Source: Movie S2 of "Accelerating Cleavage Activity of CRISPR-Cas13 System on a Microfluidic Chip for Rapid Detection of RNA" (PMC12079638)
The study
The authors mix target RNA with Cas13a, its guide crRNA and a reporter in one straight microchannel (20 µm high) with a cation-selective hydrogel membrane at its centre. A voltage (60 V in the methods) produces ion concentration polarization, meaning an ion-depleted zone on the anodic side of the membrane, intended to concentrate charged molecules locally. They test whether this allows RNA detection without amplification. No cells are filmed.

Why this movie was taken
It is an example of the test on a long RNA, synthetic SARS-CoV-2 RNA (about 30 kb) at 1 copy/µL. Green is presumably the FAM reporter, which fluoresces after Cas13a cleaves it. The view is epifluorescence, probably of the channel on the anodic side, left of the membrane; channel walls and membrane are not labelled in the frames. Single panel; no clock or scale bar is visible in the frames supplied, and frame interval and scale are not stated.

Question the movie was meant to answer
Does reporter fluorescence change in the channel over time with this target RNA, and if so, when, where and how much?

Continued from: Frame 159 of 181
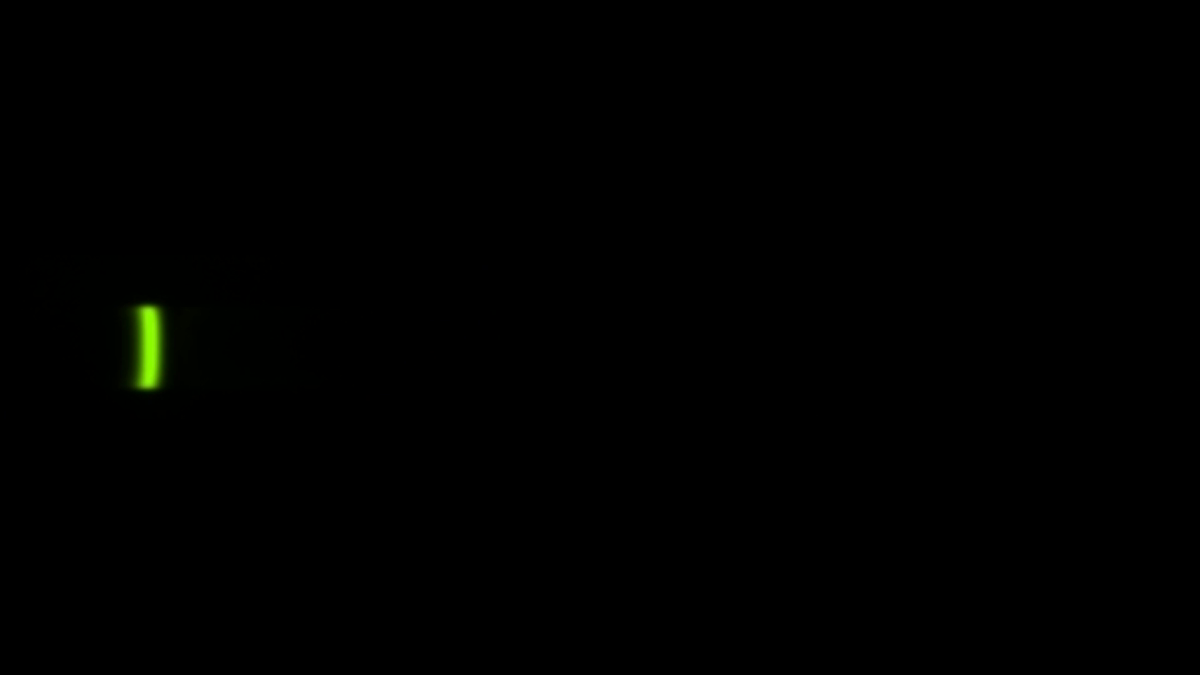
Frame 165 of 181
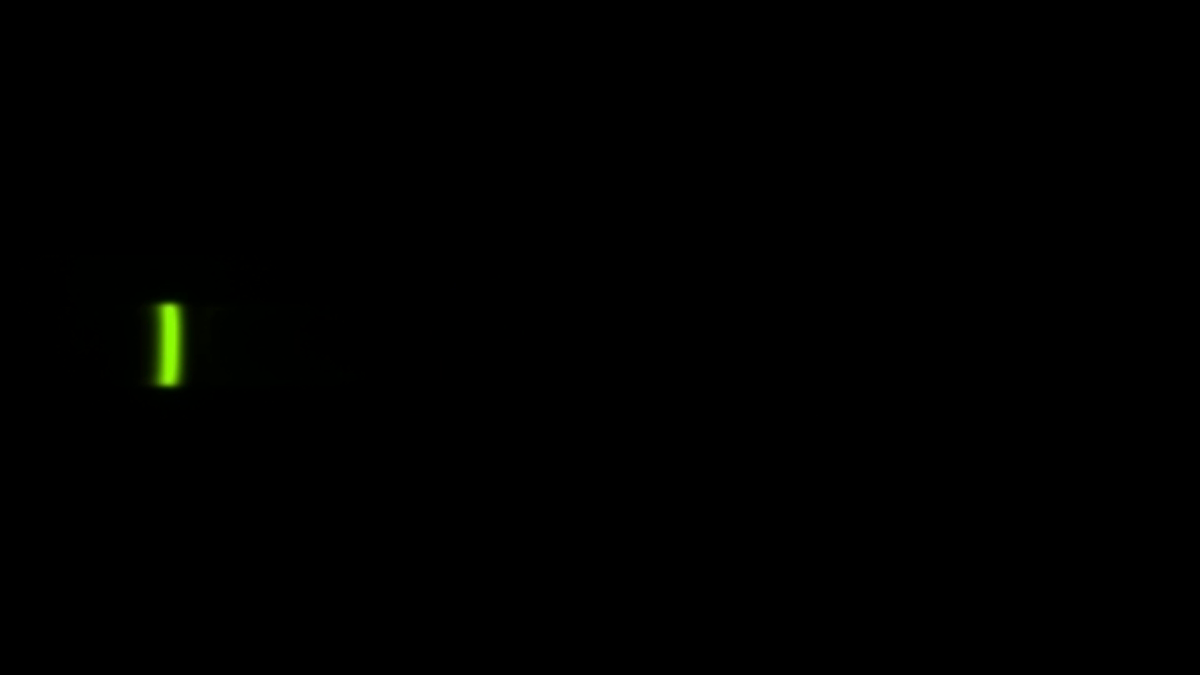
The FAM-bearing plug stays intact, but its travel reverses. It moves away from the presumed membrane until about frame 162, then turns back and quickly reaches more than twice its outward pace. If real, the return would mean that the depletion zone is collapsing and flow is overtaking electrophoretic repulsion. I favour stage repositioning instead: both wall ends shift sideways together as the return speeds up, after staying still throughout the outward run, and the plug keeps its bend and sharper membrane-facing side, whereas a sudden change in field or flow should probably distort or spread it. The turn also comes as the plug nears the edge of view, as it did at frame 47. The true motion of the depletion edge is therefore unknown here.

The plug's total FAM signal still creeps up by about three percent, while the core is at the display limit, and only the faint tail behind it leaves the plug. The trap is holding nearly all its contents, with no new evidence separating Cas13a cleavage from reporter stacking.

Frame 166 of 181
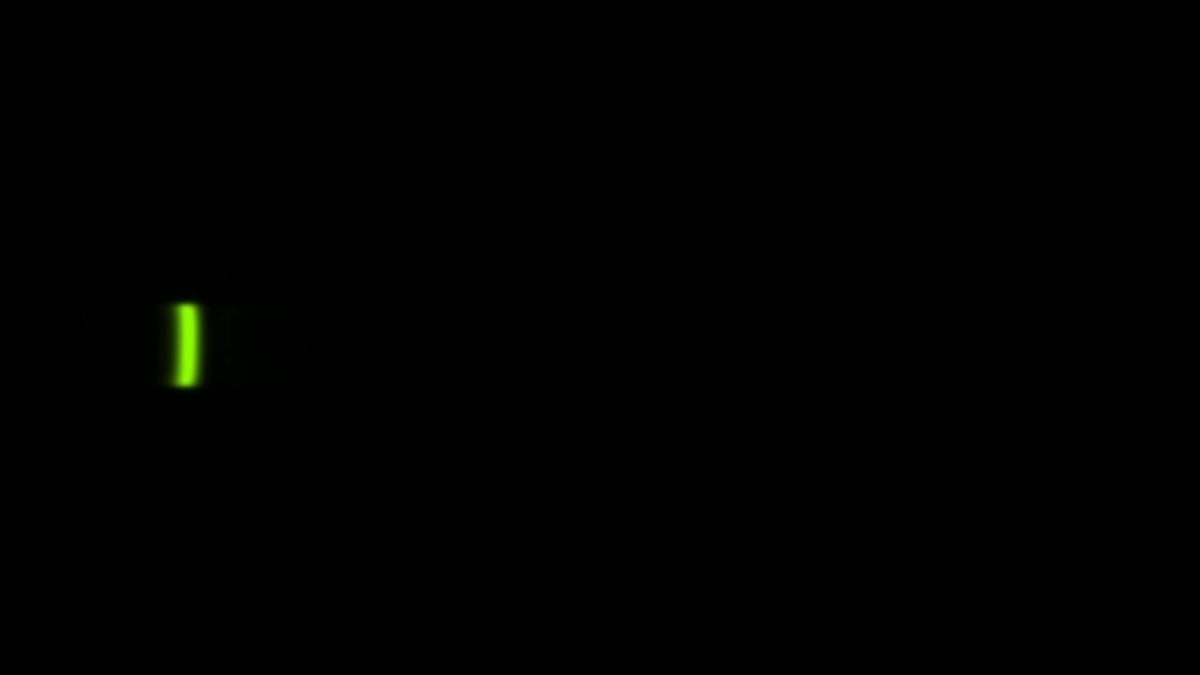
The FAM-bearing molecules stay together in one intact plug while it continues back toward the presumed membrane, shifting by nearly its own width in this single frame. Taken literally, flow would be overwhelming electrophoretic repulsion as the depletion zone collapses. A collapse that fast should probably smear or bend the plug, yet its width, slight bend and sharper membrane-facing side are all preserved. Both wall ends also shift sideways together by a small amount, about half a percent of the channel width but well above their jitter when the view is still. Stage repositioning therefore remains the better reading. The real position of the depletion edge is still unknown.

FAM fluorescence shows no gain in this step: the total signal is unchanged and the core is at the display limit. Only the very faint tail, around one percent of the plug's brightness, lies behind it, so the trap seems to be holding nearly all its contents, and one frame says nothing new about Cas13a cleavage versus reporter stacking.

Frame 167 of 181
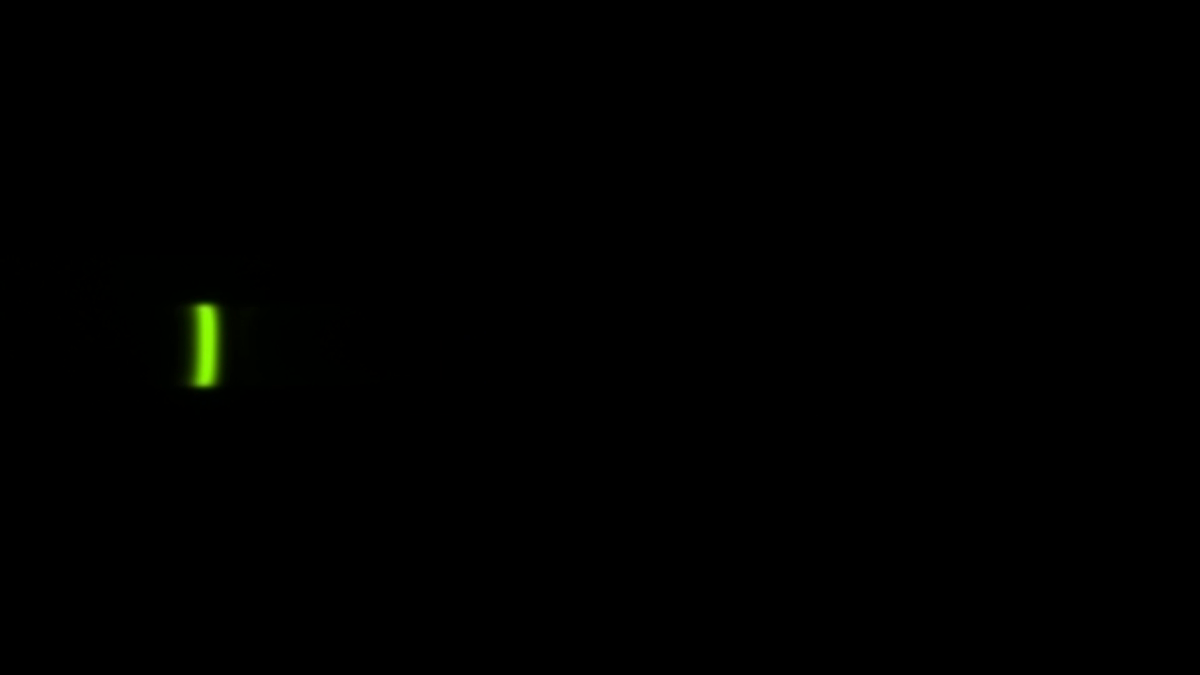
The FAM-bearing molecules remain one intact plug, which moves toward the presumed membrane by about another plug width in this frame. The return continues at a similar fast pace. Across the channel, the plug keeps its width, slight bend and sharper membrane-facing side, and the very faint tail on its membrane side neither brightens nor lengthens. If the depletion zone were really collapsing, flow would have to carry the whole plug at one speed from wall to wall without loosening it, which seems unlikely. Stage repositioning therefore still fits better, though the wall ends shift sideways very little in this step and no clear fixed landmark is in view.

FAM fluorescence shows no clear gain: the flanks and total signal are essentially unchanged, and the core is at the display limit. The trap appears to be holding nearly all its contents, and this single step adds nothing to the choice between Cas13a cleavage and reporter stacking.

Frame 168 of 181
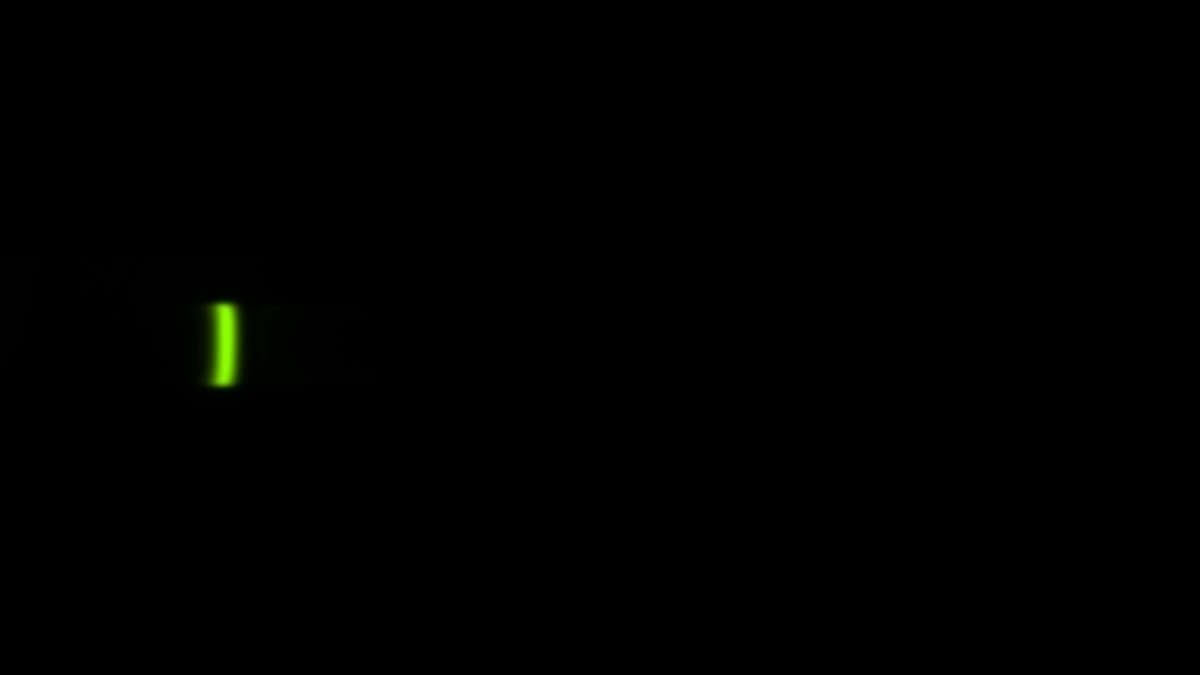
The FAM-bearing molecules remain one intact plug, which shifts toward the presumed membrane by about another plug width, so the fast return continues without clear slowing. The wall ends and mid-channel move together, and mid-channel still lies slightly nearest the membrane. A collapsing depletion zone would have to let flow carry the plug back without shearing or spreading it. Both wall ends also shift sideways together, slightly but well beyond their jitter, and a very faint curved feature, probably part of the chip, enters view ahead of the plug. Stage repositioning therefore gains support, although true movement of the depletion edge cannot be measured here.

FAM fluorescence does not rise. The total signal slips by about one percent, which uneven illumination across the field could explain, so it does not indicate loss of reporter. The membrane-facing side is still the sharper one, as a steep field gradient would make it, and only the faint tail lies behind the plug. Cas13a cleavage and reporter stacking remain unresolved.

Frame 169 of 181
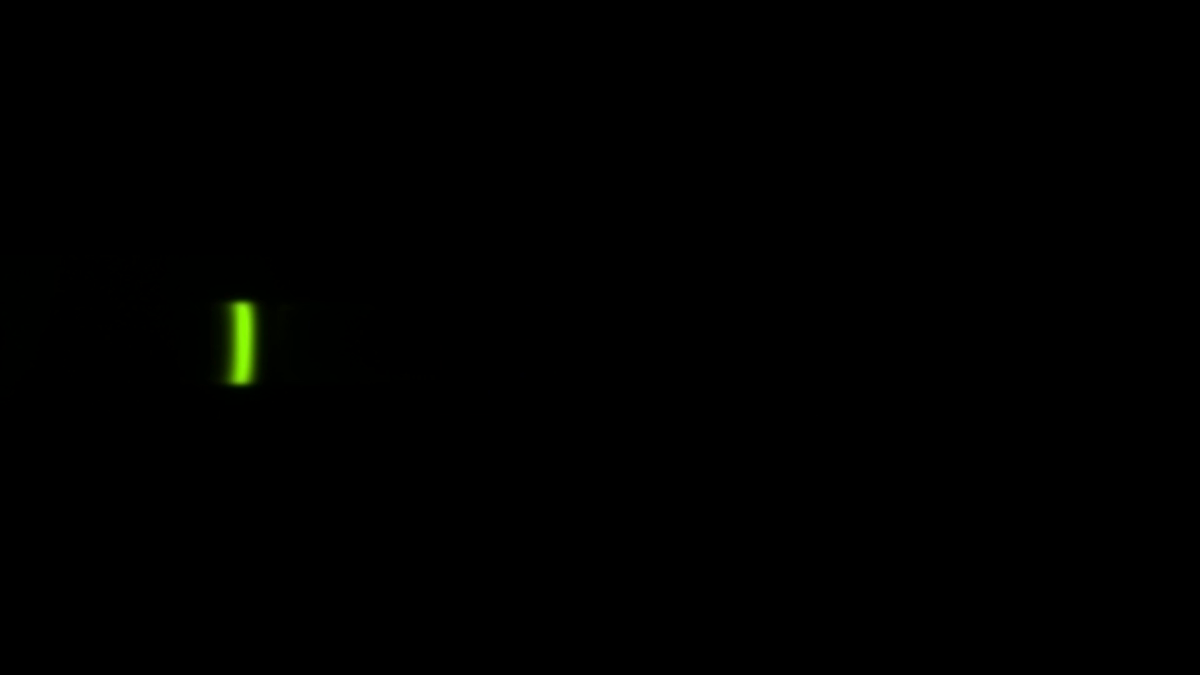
The FAM-bearing molecules stay together in one intact plug, which again moves toward the presumed membrane by about its own width, with no clear slowing. Both wall ends also shift sideways by about two percent of the channel width, together and in the same direction, and the faint curved feature ahead of the plug moves the same way. Flow inside a fixed channel cannot move either, so this strengthens stage repositioning over collapse of the depletion zone. A tilted channel fits poorly, because the walls stayed level while the plug ran outward along the channel. Some real movement of the depletion edge could still be hidden within the travel.

The plug keeps its width and slight bend, and only the faint tail lies on its membrane side, so the trap appears to be holding nearly all its contents. Total FAM signal again slips by about one percent, probably because the plug is carried into slightly dimmer illumination, and the core is near the display limit. This step therefore gives no new evidence for Cas13a cleavage over reporter stacking.

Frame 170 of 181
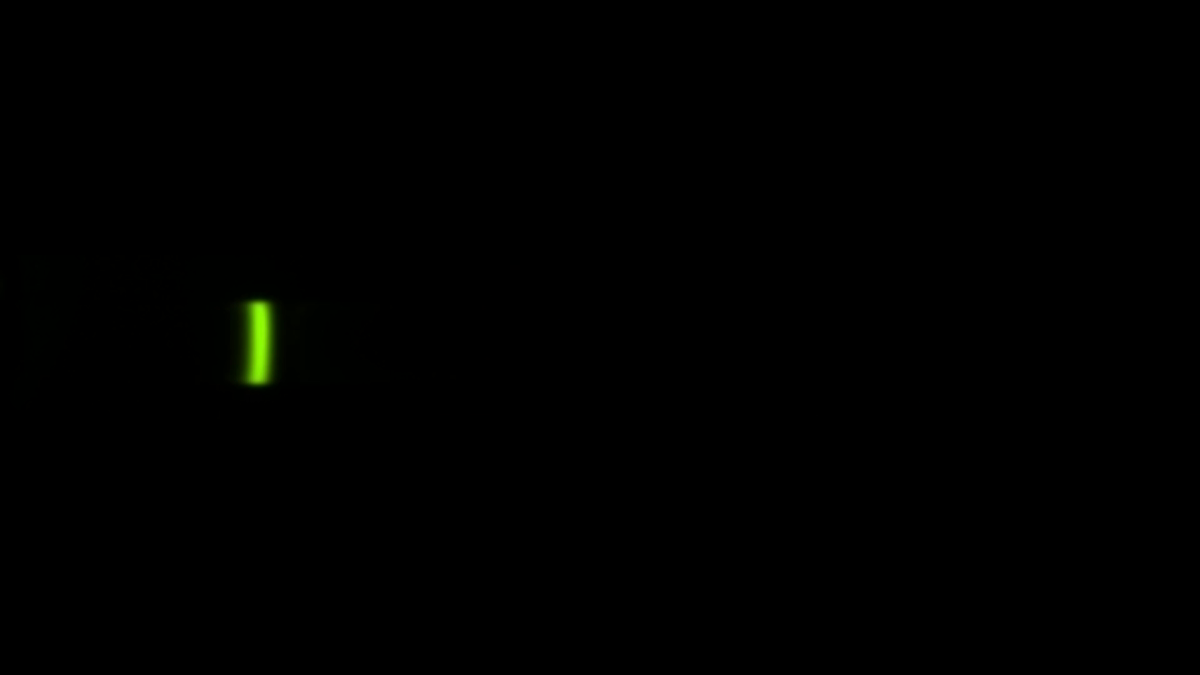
The FAM-bearing molecules remain confined to one intact plug, which moves toward the presumed membrane by nearly its own width again, without clear slowing. The wall ends and mid-channel travel together, and the slight bend persists, with mid-channel still nearest the membrane. The faint curved feature of the chip travels the same way, at least as far as the plug, while the walls shift only slightly. The whole chip is therefore being moved in the view, and the return does not report a collapse of the depletion zone. If anything, the depletion edge is still advancing a little relative to the chip.

FAM fluorescence shows no gain. The core looks slightly less filled and the total signal falls by about two percent, continuing a slow slide that accompanies the fast travel and probably reflects uneven illumination, although a small loss of fluorophore is not excluded. The flank away from the membrane remains the softer one, and only the faint tail lies behind, so the trap appears to be holding nearly all its contents. Cas13a cleavage and reporter stacking remain unresolved.

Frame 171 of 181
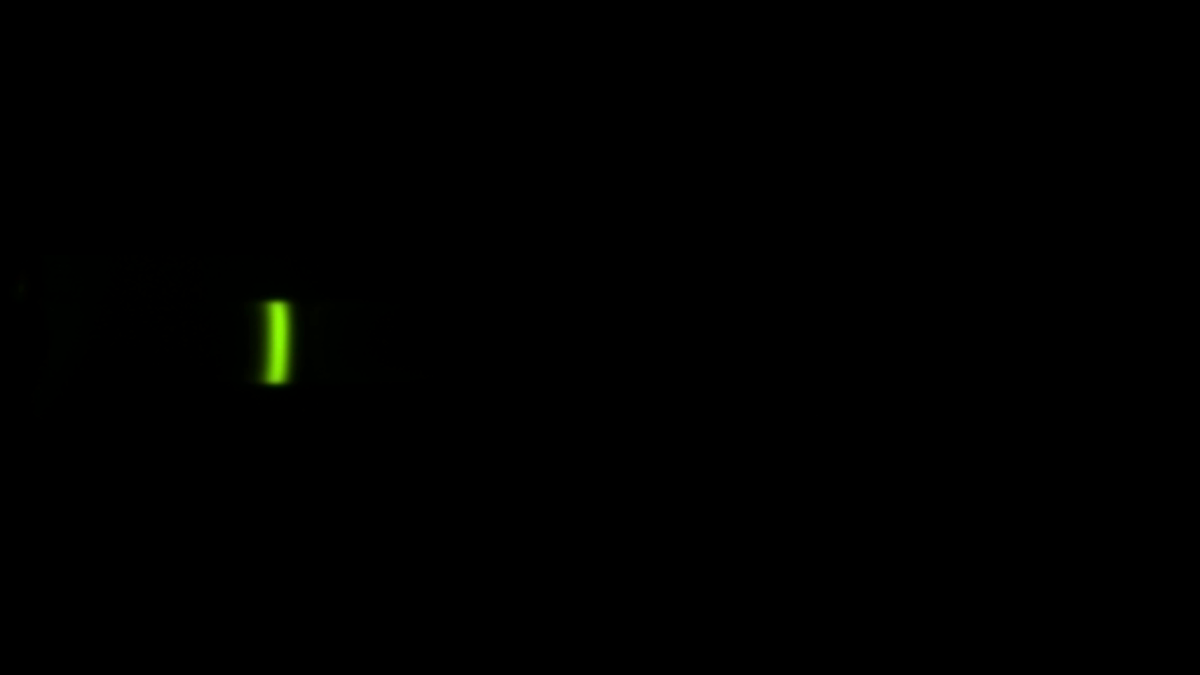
The FAM-bearing molecules remain confined to one intact plug, which moves toward the presumed membrane by about its own width, much like the preceding steps. The wall ends and mid-channel again travel together, and mid-channel still lies slightly nearest the membrane, so nothing suggests that a collapsing depletion zone is letting flow shear the plug. The faint curved feature of the chip, and a small bright spot just outside the channel wall, move the same way and at least as far as the plug. Stage repositioning is therefore now well supported, with the depletion edge probably still advancing slightly relative to the chip.

FAM fluorescence shows no gain. Total signal slips by another two percent or so while the core stays near the display limit, which probably reflects uneven illumination along the path rather than loss of reporter. The plug's flanks keep their sharpness and only the faint tail lies on the membrane side, so the trap appears to be holding nearly all its contents. Cas13a cleavage and reporter stacking remain unresolved.

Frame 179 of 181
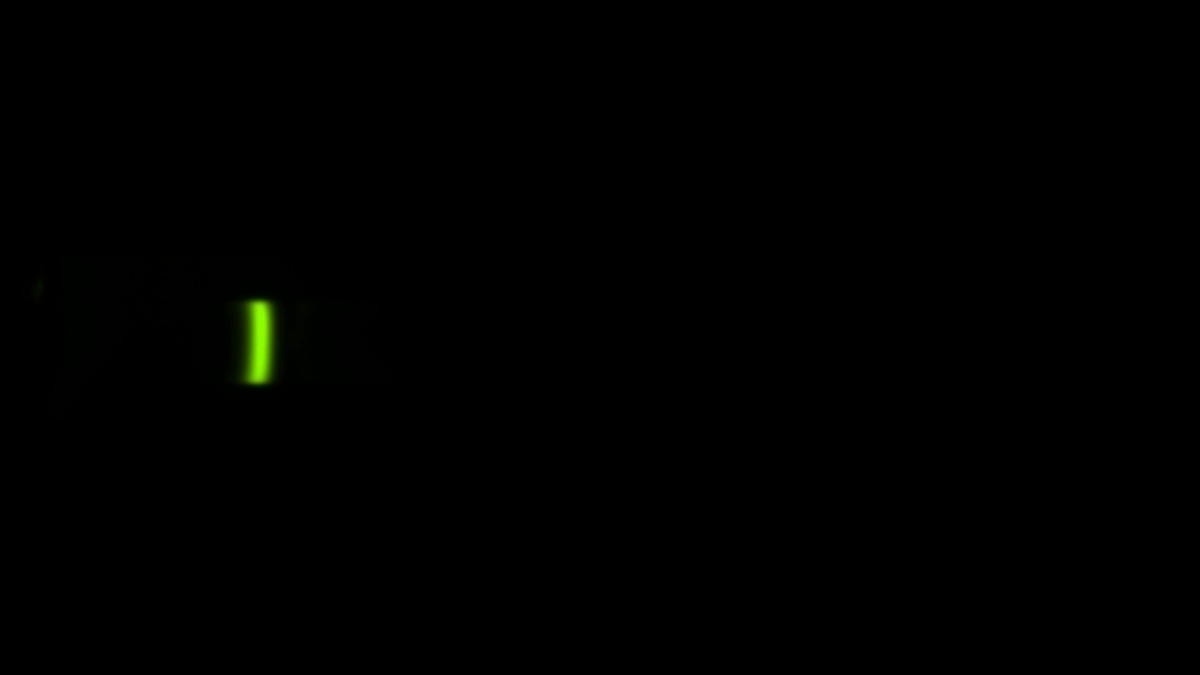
The FAM-bearing plug resumes its travel away from the presumed membrane after one more fast return step, turning at frame 172. In that last step a bright spot outside the channel wall moves the same way and farther than the plug; afterwards the spot and the curved chip feature stand still while the plug moves past them. The fast return was therefore stage repositioning, and the renewed outward travel is a real advance of the depletion edge. It proceeds by about a twentieth of a channel width per frame, roughly two-thirds of the pace seen before the return, so the front is probably slowing as the depletion zone lengthens. The plug's slight bend persists.

After dipping to frame 172, FAM signal recovers and the core fills out again. At the same place in the view, the plug is about four percent brighter in total than it was during the fast return, so uneven illumination does not explain the whole gain and fluorescent FAM is probably still accumulating. Fluorescence remains confined to the plug, well above its early level. This fits detection by Cas13a, but without a no-target control, stacking of partly quenched reporter remains possible.

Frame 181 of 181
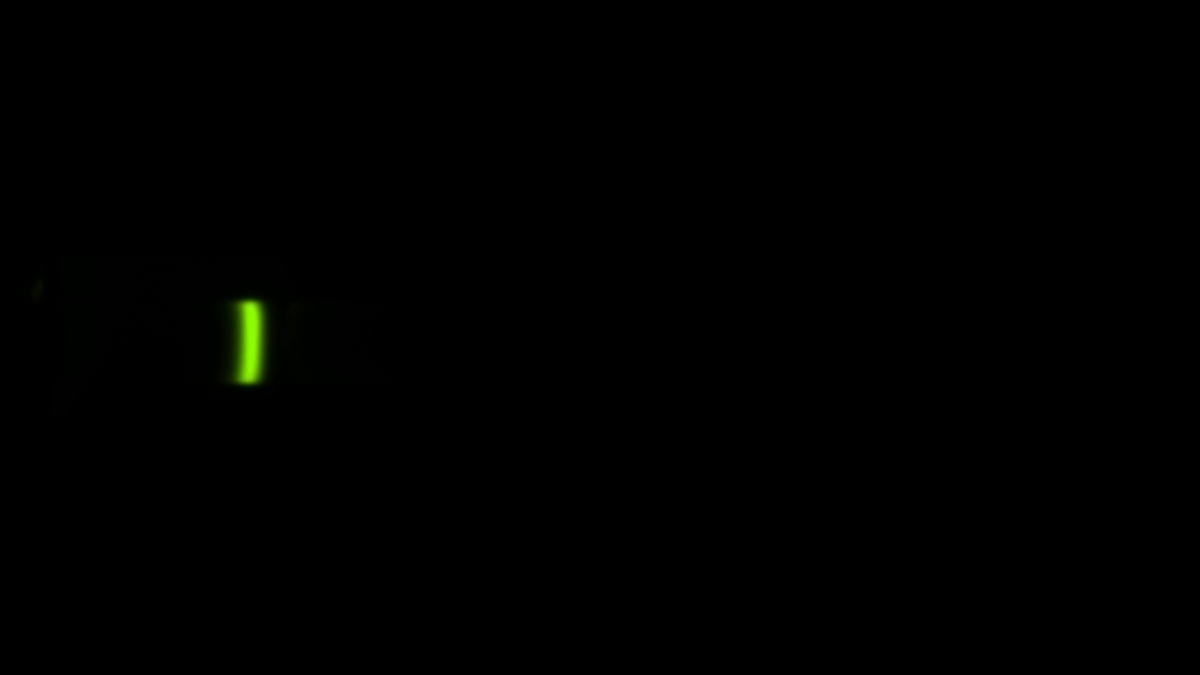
The system ends the movie in the same state: the depletion edge holds the FAM-bearing molecules in one intact plug, which moves away from the presumed membrane by two nearly equal steps. The fixed features of the chip stay put in the view, so this is a real, slow advance of the depletion edge. The plug keeps its slight bend, with only a very faint tail behind it.

Total FAM signal rises by about two percent in these two steps while the core is at the display limit, so the signal has not reached its maximum by the end. Over the whole recording, visible fluorescence stays almost entirely in the plug. It appears abruptly around frames 24-36, is then mostly repacked with little net gain, rises most strongly from about frame 99 to 150, and increases more slowly afterwards. A growing load of fluorescent FAM at nearly constant width fits Cas13a cleaving concentrated reporter, but stacking of partly quenched reporter could also contribute. A no-target control under the same voltage would be needed to separate them.

